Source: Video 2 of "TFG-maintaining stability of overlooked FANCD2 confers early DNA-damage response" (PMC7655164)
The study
The authors compare two forms of the Fanconi anemia protein FANCD2 (V1 and V2) in human cells exposed to ultraviolet-B (UVB), and test whether the protein TFG (TRK-fused gene) has a role in how FANCD2-V2 responds.

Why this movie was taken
It is the wild-type condition in a set of four (Videos 2-5), the others using a deletion mutant or TFG-silenced cells. A live U2OS cell with normal endogenous TFG is co-transfected with GFP-tagged wild-type FANCD2-V2 (green) and RFP-tagged wild-type TFG (red). The methods give UVB at 25 J/m2 before confocal imaging. Panels: green top left, red top right, merge bottom left, bottom right empty. No clock or scale bar is seen in the frames supplied; the figure legend says one image every 30 min, the methods say every 15 min for 4-6 h, so the interval is unsure. The file repeats frames (about 19 distinct).

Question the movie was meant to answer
Where are FANCD2-V2 and TFG in the cell after UVB, and do their location and brightness change over time?

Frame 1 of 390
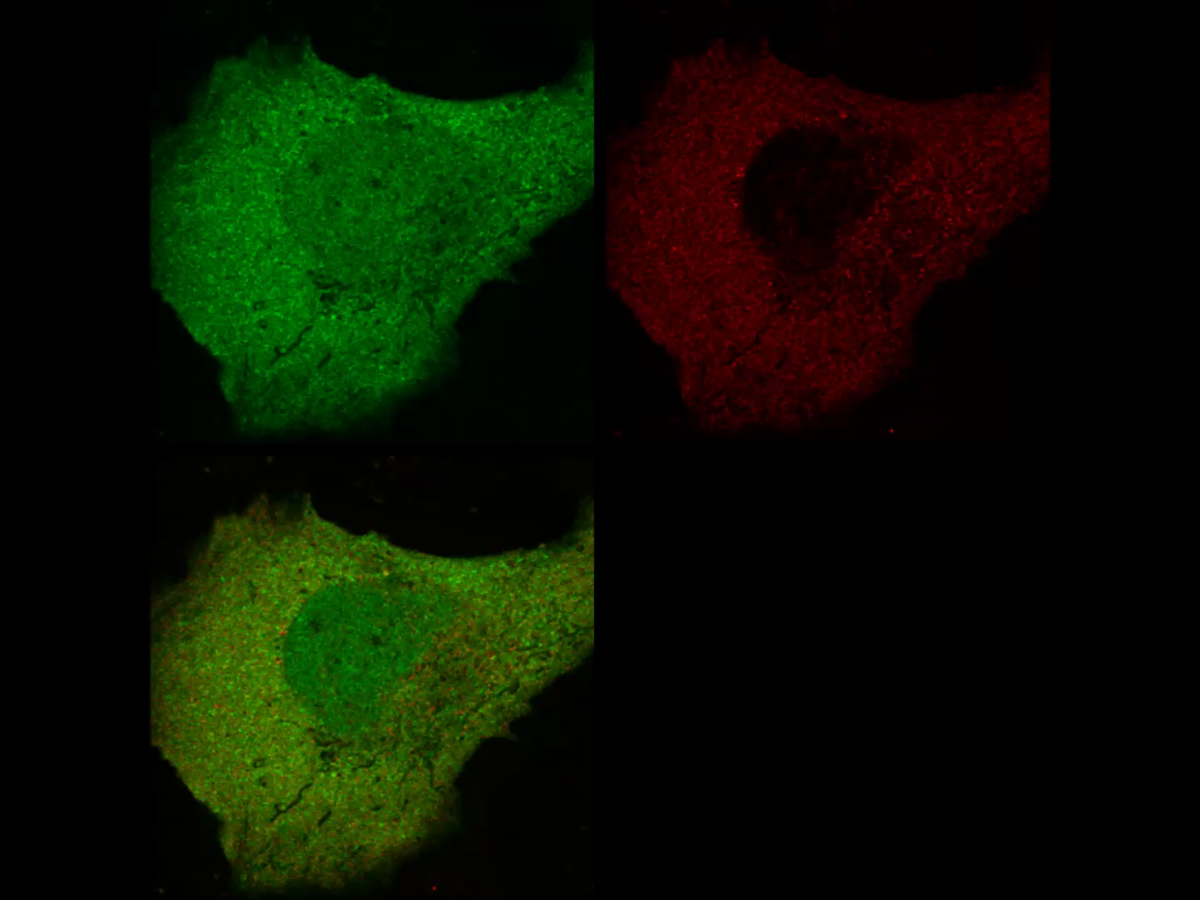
This U2OS cell carries two tagged proteins that normally work in different places. FANCD2 is a nuclear genome-guarding protein: in other work, stalled replication leads to its monoubiquitination, and it clamps onto DNA with FANCI, often forming nuclear foci. V2 is an alternative form of it. TFG is best known as an oligomerizing cytoplasmic protein at ER exit sites, where it helps organize COPII transport. UVB creates pyrimidine dimers that block polymerases, so the experiment asks whether damage changes where the two proteins sit, or how much of each there is.

At the start, FANCD2-V2 fills both compartments, somewhat weaker in the nucleus than in the surrounding cytoplasm, with no distinct nuclear foci; the few small nuclear gaps are probably nucleoli. TFG is almost entirely cytoplasmic, leaving the nucleus dark, and forms fine puncta that stand out beside the nucleus, plausibly ER exit sites. The two share the cytoplasm, but many of their grains remain separate, so this overlap does not show binding. Both are excluded from slender cytoplasmic gaps, probably mitochondria or other organelles. The cell is well spread and looks intact. Both proteins are overexpressed, which may enlarge the cytoplasmic FANCD2-V2 pool, and the time since UVB is unknown.

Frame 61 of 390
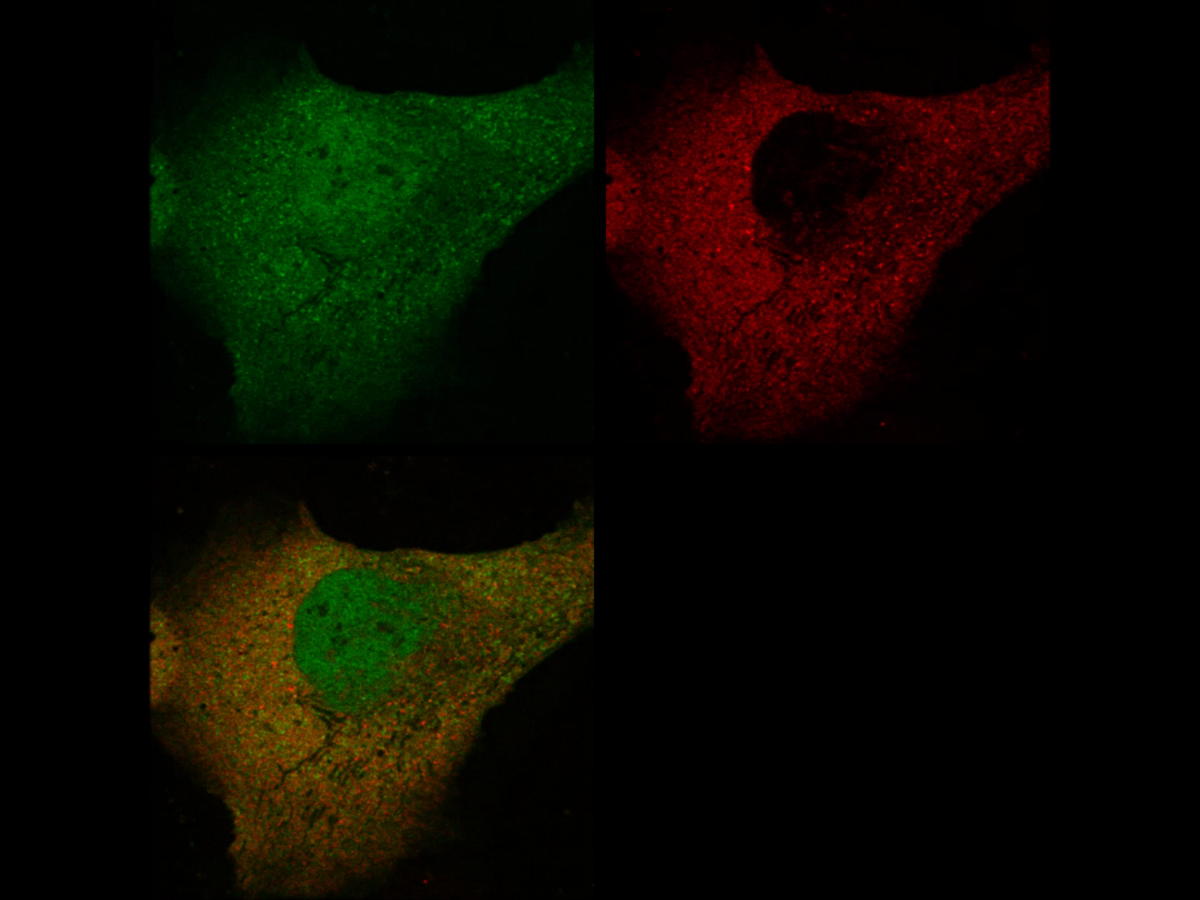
The balance between the two proteins is shifting: FANCD2-V2 is falling in the cytoplasm while TFG rises. FANCD2-V2 first dims in both compartments; the nucleus then recovers some signal as the cytoplasm fades further, so it now slightly outshines the surrounding cytoplasm, with clearer nucleolus-like gaps. Import or nuclear retention of damage-responsive FANCD2-V2 could do this, as could selective cytoplasmic loss, but no distinct repair foci have appeared. TFG brightens across the cytoplasm and in its puncta, yet stays out of the nucleus, so it is not following FANCD2-V2 there.

Bleaching could dim the GFP but would not by itself reverse the nuclear-to-cytoplasmic ratio; a focal shift, suggested by the blurred cell margins, might contribute to that reversal. The TFG rise may be UVB-induced or simply continuing expression and RFP maturation after transfection. The cell remains spread while its edge remodels and organelle-like gaps rearrange, so it shows no obvious sign of dying.

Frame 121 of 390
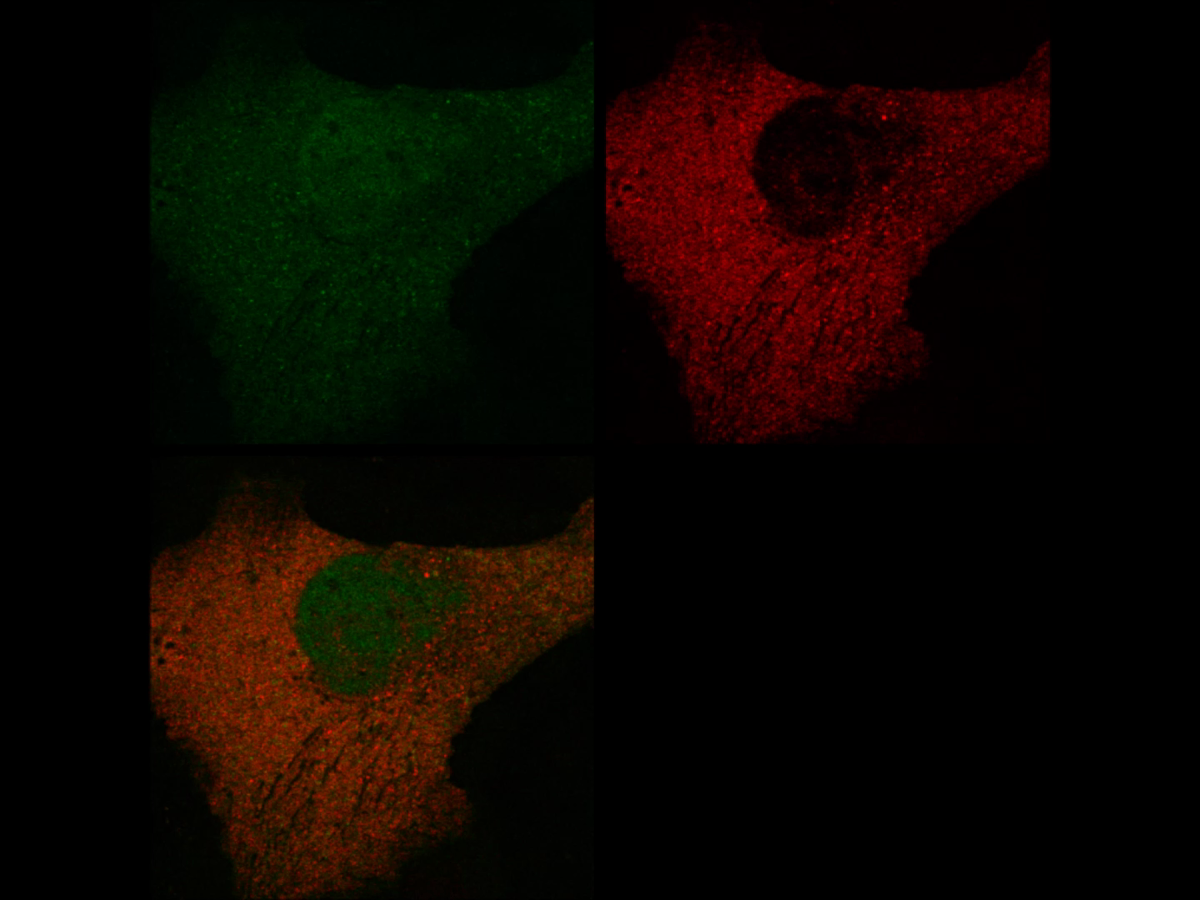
The cell's visible FANCD2-V2 pool is now shrinking in both compartments. GFP falls steadily, by about 30% per image, and nucleus and cytoplasm each lose about half, so the nucleus stays roughly 1.4 times as bright as the cytoplasm around it. A nearly constant ratio means that the earlier nuclear bias is kept but hardly grows, which weakens continued net import as the main process. Turnover of the tagged protein could produce this decline, but so could cumulative GFP bleaching, and this movie alone cannot separate them. FANCD2-V2 still forms no distinct nuclear foci.

TFG continues to build up through the cytoplasm, but more slowly, by a little over a tenth, so general leakage or cell loss is unlikely to explain the FANCD2-V2 decline. The opposite trends do not show that one protein controls the other. The nucleus still largely excludes TFG; faint grains across it may be cytoplasm above or below, or in a nuclear fold.

The organelle-like gaps below the nucleus become elongated and roughly parallel, probably mitochondria aligned along the cytoskeleton, while the margin keeps remodeling and the cell stays spread.

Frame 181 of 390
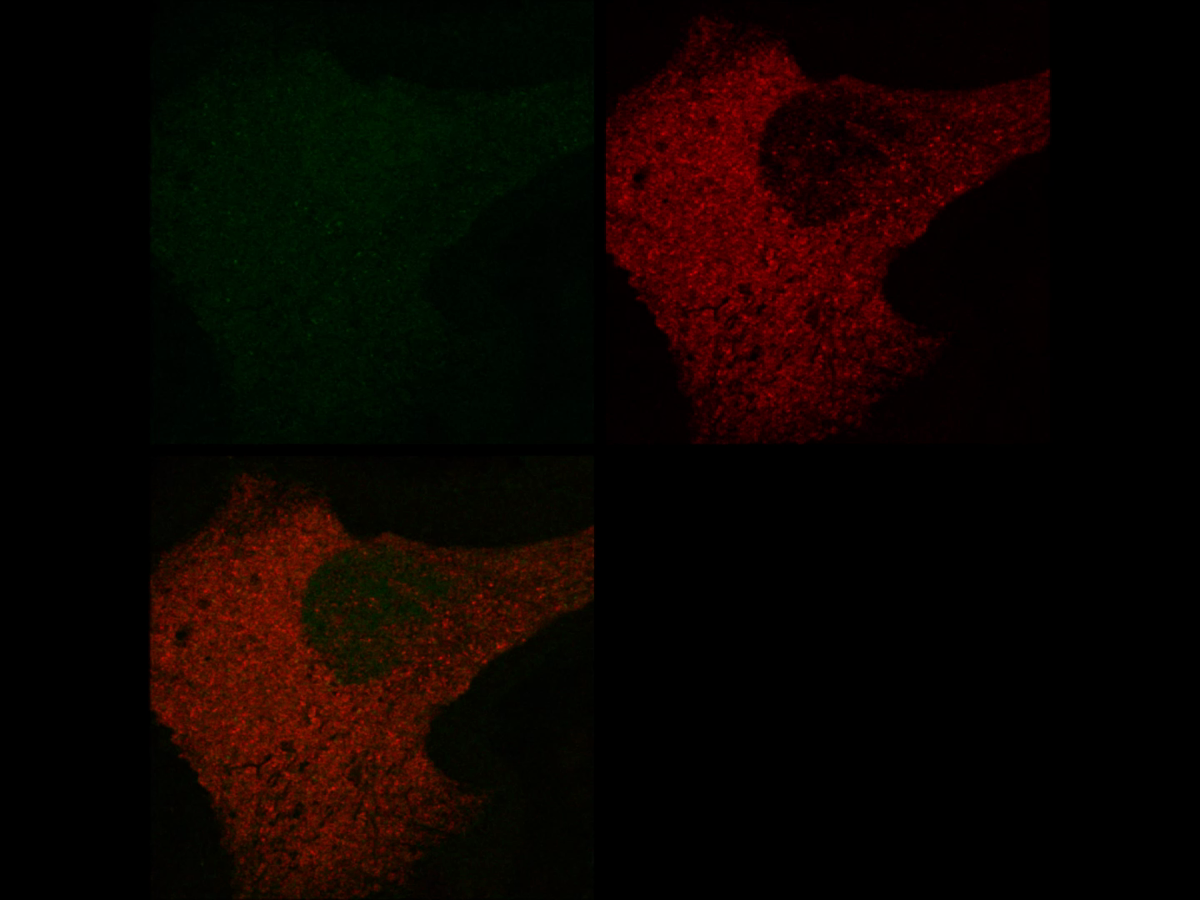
The cell has now lost most of its visible FANCD2-V2, with the whole-cell GFP signal down to about an eighth of its starting level. The nuclear pool and the cytoplasmic grains fade together, each losing a little over half in this interval, yet the nucleus remains the brighter compartment: about 1.6 times its surroundings midway and 1.3 times at the end. The last image resembles the second one in focus, with similarly crisp margins and TFG grains over the nucleus, but there FANCD2-V2 was slightly weaker in the nucleus than around it. The relative nuclear bias is therefore hard to explain by focus alone; import, nuclear retention or faster cytoplasmic loss could produce it. The overall fading, with no foci, fits bleaching or turnover of the whole pool better than gathering at damaged DNA.

TFG peaks midway and then drops by roughly a tenth, so its accumulation has ended while FANCD2-V2 loss continues; some of the drop may be focal. More TFG grains now lie across the nucleus. They follow streaks where the nucleus looked lobed midway, so they are probably cytoplasm in folds or just above or below it, rather than TFG import.

The parallel organelle gaps give way to shorter, branched, less ordered ones, plausibly mitochondria rearranging, though the focal change could shorten them too. One concave margin draws inward, but the cell stays spread, without blebbing or rounding.

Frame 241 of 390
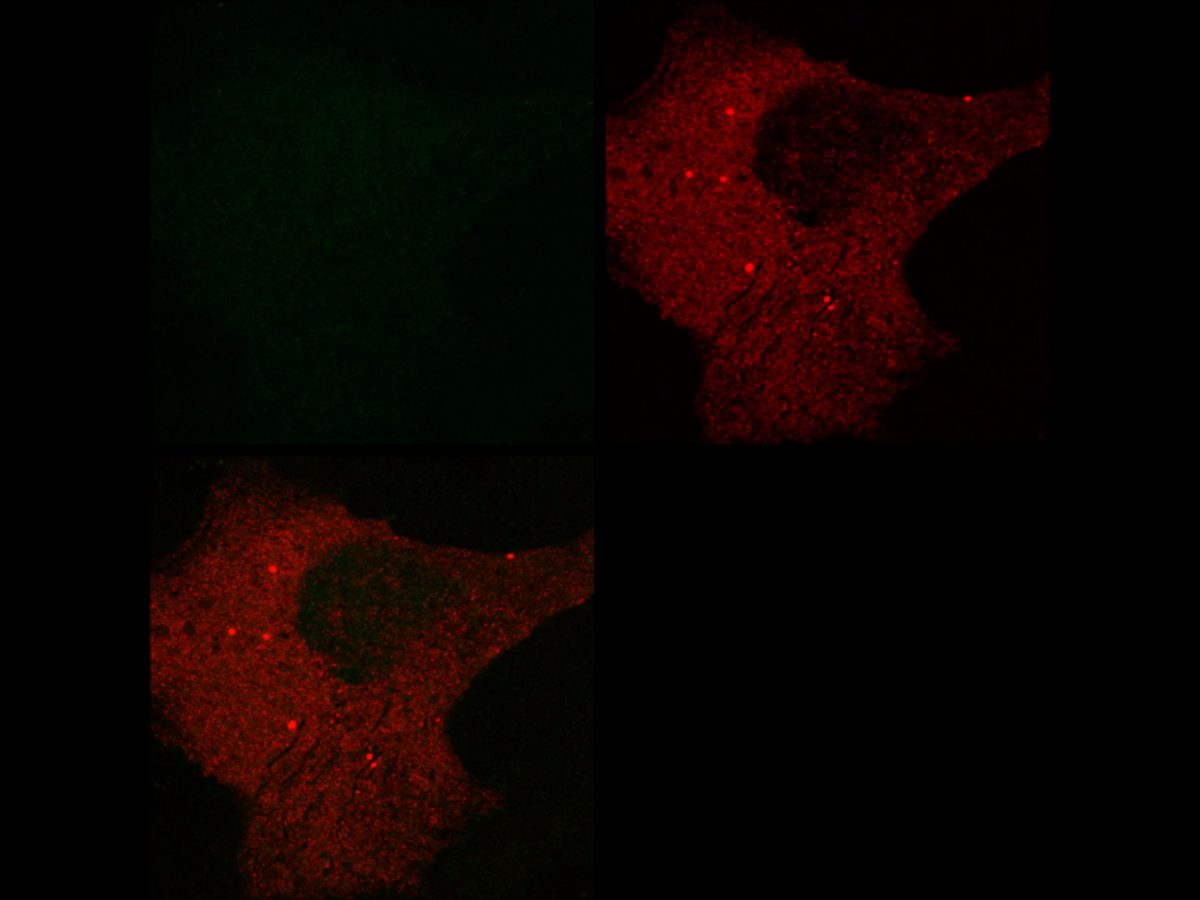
TFG is now gathering into a few large, compact bodies instead of staying only as fine grains. Midway, two bright bodies stand out in the broad cytoplasm, with smaller ones near the nucleus and margins; by the end about seven are scattered there, some rounder and larger. None lies clearly in the nucleus. Overexpressed TFG in HeLa cells likewise starts dispersed and then suddenly condenses into foci, with no DNA damage needed; this depends on its disordered region, since the folded PB1-containing end alone does not form such condensates (PMC12009431). Condensation driven by a high TFG level is thus a strong candidate here, and UVB stress may or may not add to it. Delivery to autophagosomes or lysosomes is another possibility, since many red fluorescent proteins survive in acidic compartments. The bodies are too widely spaced to match individually between images, so fusion cannot be inferred.

Diffuse TFG has stopped rising and now dims slightly; the bodies hold only about one percent of the TFG signal, too little to account for this, so turnover, bleaching or focus may contribute. FANCD2-V2 is very faint, with its remnant still somewhat stronger in the nucleus, so its absence from the bodies tells us little. Elongated, parallel organelle gaps reappear below the nucleus, and the cell remains spread.

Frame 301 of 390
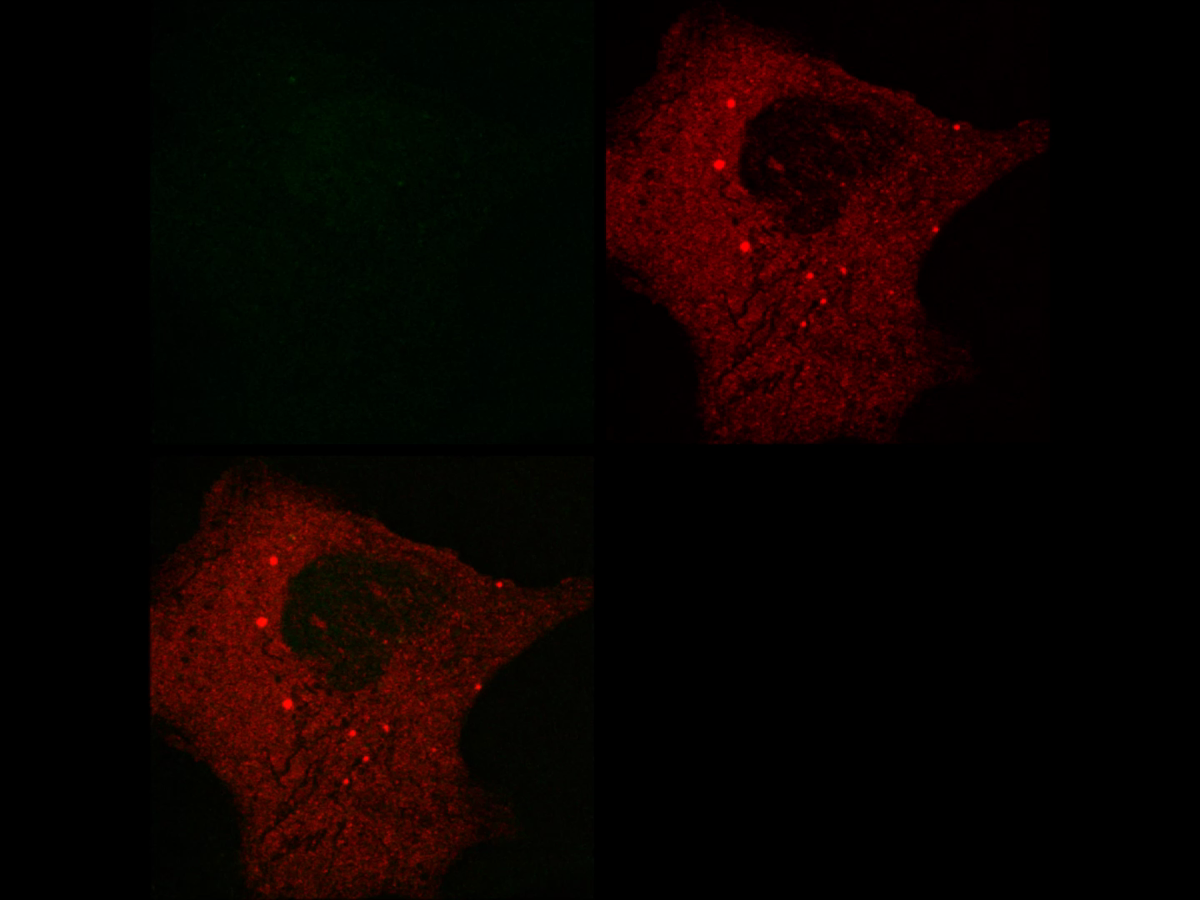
TFG is still gathering into compact cytoplasmic bodies, which now look long-lived rather than transient. Two bodies beside the nucleus lie well apart, then close together, and finally a single larger body sits near that place. This fits coalescence, as expected of liquid-like condensates or fusing degradative vesicles, but one body leaving the focal plane would look the same, and neighbours with no nearby partner also look larger in the last image. Other bodies appear below the nucleus and at the concave margin, bringing the total to about nine. Diffuse TFG holds roughly steady, so most of it has not been taken into the bodies.

The nucleus again looks clearly lobed, and TFG streaks and a small TFG-bearing island within its outline follow the creases. That supports cytoplasm in folds, rather than TFG import. FANCD2-V2 is close to background, but the little that remains is brighter in the nucleus than in the cytoplasm, roughly 1.6 to 2 times, so the nuclear bias has outlasted most of the signal. Its few faint specks do not match the TFG bodies and do not look like repair foci.

The organelle-like gaps below the nucleus lengthen and become sinuous. The cell's arm narrows and a nearby protrusion thins, but there is no blebbing or rounding.

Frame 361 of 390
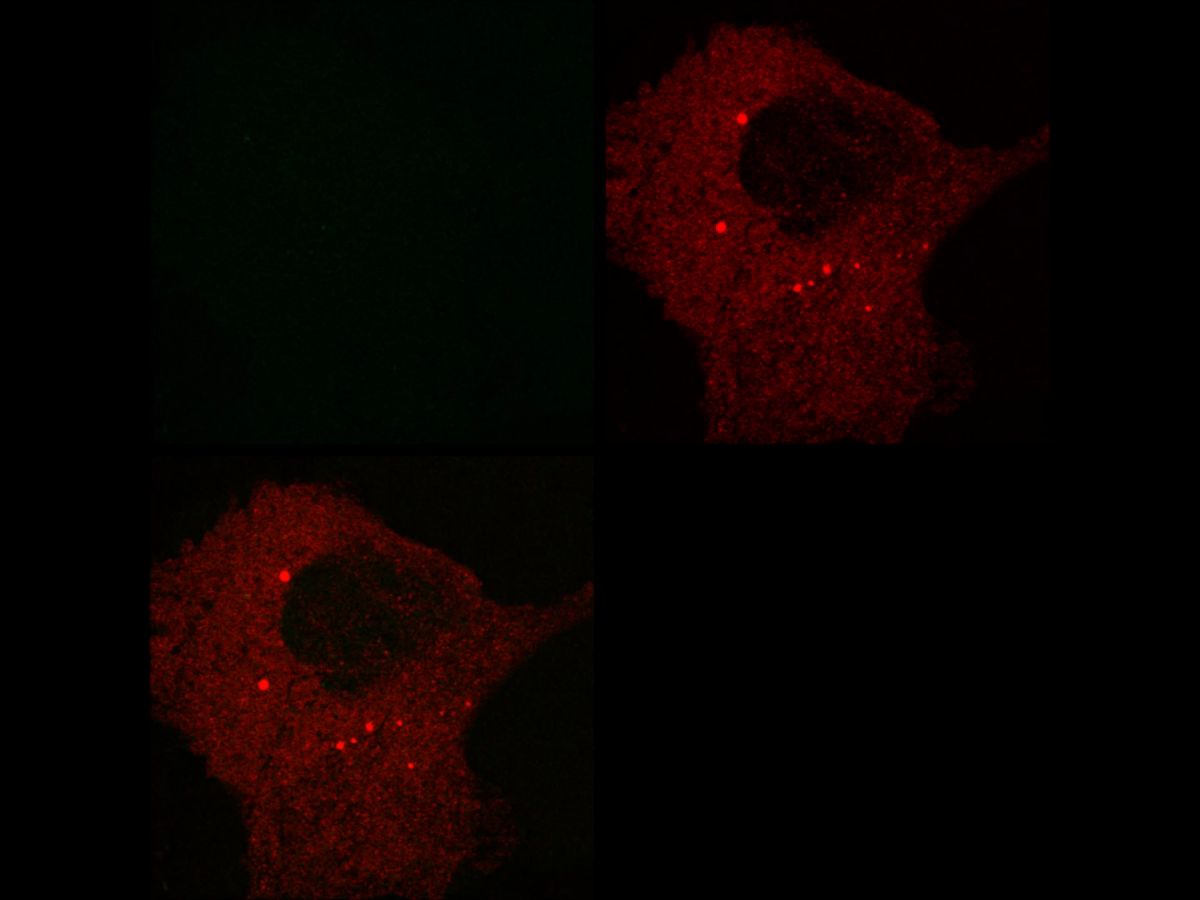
TFG remains concentrated in mobile cytoplasmic bodies, but these do not simply keep fusing. Below the nucleus, three bodies draw into a tight cluster midway, then lie spaced along a line; if they are the same three, they met without merging. That weakens close approach as evidence for coalescence and suits vesicles or firm aggregates at least as well as liquid droplets. The three bodies beside the nucleus become two, one now against its edge, but fusion and loss of focus remain indistinguishable. About eight bodies remain, none clearly inside the nucleus.

Diffuse TFG dims without matching growth of the bodies, so turnover or bleaching probably contributes. The TFG streaks across the nucleus break up into sparse grains, consistent with a changing fold or focal plane rather than TFG accumulating inside. FANCD2-V2 is essentially at background, without repair foci.

The long organelle gaps give way to finer, shorter ones. The cell's broad margin becomes serrated, its upper protrusion pulls back and its arm thins, suggesting local retraction, but the cell remains spread and shows no blebbing.

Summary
UVB-induced DNA lesions block replication; in other work FANCD2 answers by being clamped on DNA with FANCI (PMC7156235), while TFG organizes ER exit sites for secretion (PMC4885023). In this U2OS cell, FANCD2-V2 begins in both nucleus and cytoplasm and TFG almost wholly in the cytoplasm (frame 1). FANCD2-V2 then declines, at first more in the cytoplasm, so the nucleus becomes about 1.3 times brighter than its surroundings by frame 61. Both pools then fade together, by about 30% per image, to an eighth of the start by frame 181 and near background by 301; the nucleus stays the brighter compartment throughout, with no distinct repair foci. TFG rises after frame 31, peaks near 151 and is lower by 181. Between 181 and 241 it starts gathering into compact cytoplasmic bodies, which persist and move while the diffuse pool slowly dims. The cell remodels its margins but stays spread, without blebbing. The file holds 13 distinct images, each shown for 30 frames, so frames 121, 241 and 361 fall 1, 2 and 3 h after the first image at 15 min spacing, or 2, 4 and 6 h at 30 min; only the latter fits the stated 4-6 h of imaging.

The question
The movie answers partly. It clearly shows the tagged proteins' positions: FANCD2-V2 in nucleus and cytoplasm (frames 1 and 121), TFG cytoplasmic and largely excluded from the nucleus throughout. Brightness changes are also clear: FANCD2-V2 falls nearly to background (121, 181, 301), while TFG rises, then forms bodies and dims (151, 301, 361). A modest relative shift of FANCD2-V2 toward the nucleus appears at frame 61 and lasts. Focus exaggerates it there, but images with matching focus (31 and 181) still differ, from just below the surrounding cytoplasm to about 1.3 times it. Import, retention or faster cytoplasmic loss could cause this. The shared cytoplasm does not show binding. GFP bleaching cannot be separated from protein turnover: loss of a constant fraction per image fits either, and GFP also fades in the companion Videos 3-5, so the decline is not special to this condition. Without an unirradiated cell, neither trend can be assigned to UVB. One overexpressing cell cannot show that TFG controls FANCD2-V2.

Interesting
TFG forms compact, mobile bodies late (frames 301 and 361). Overexpressed TFG condenses in this way in HeLa cells, and such condensates can fuse (PMC12009431), so condensates driven by expression level are a strong candidate; aggregates or degradative vesicles remain possible, since three neighbours seemed to meet without merging. FRAP, LAMP1, LC3 and SEC31 markers, unirradiated cells, and TFG mutated in its disordered condensation-driving region would test this.

The nucleus looks lobed in several images, with TFG-bearing streaks and a small island inside its outline (frames 61, 151 and 301). These are probably cytoplasm in envelope folds, perhaps under cytoskeletal tension; I am moderately confident, because a focal shift could mimic part of it. Z-stacks with a lamin marker, with and without actomyosin or microtubule inhibitors, would tell.

Organelle-like gaps alternate between long, parallel or sinuous forms (121, 301) and shorter ones (181, 361). Mitochondria may be rearranging or dividing under stress, but their identity is a guess and focal plane could alter apparent length. A mitochondrial dye, volume imaging and DRP1 inhibition, compared with unirradiated cells, would test this.

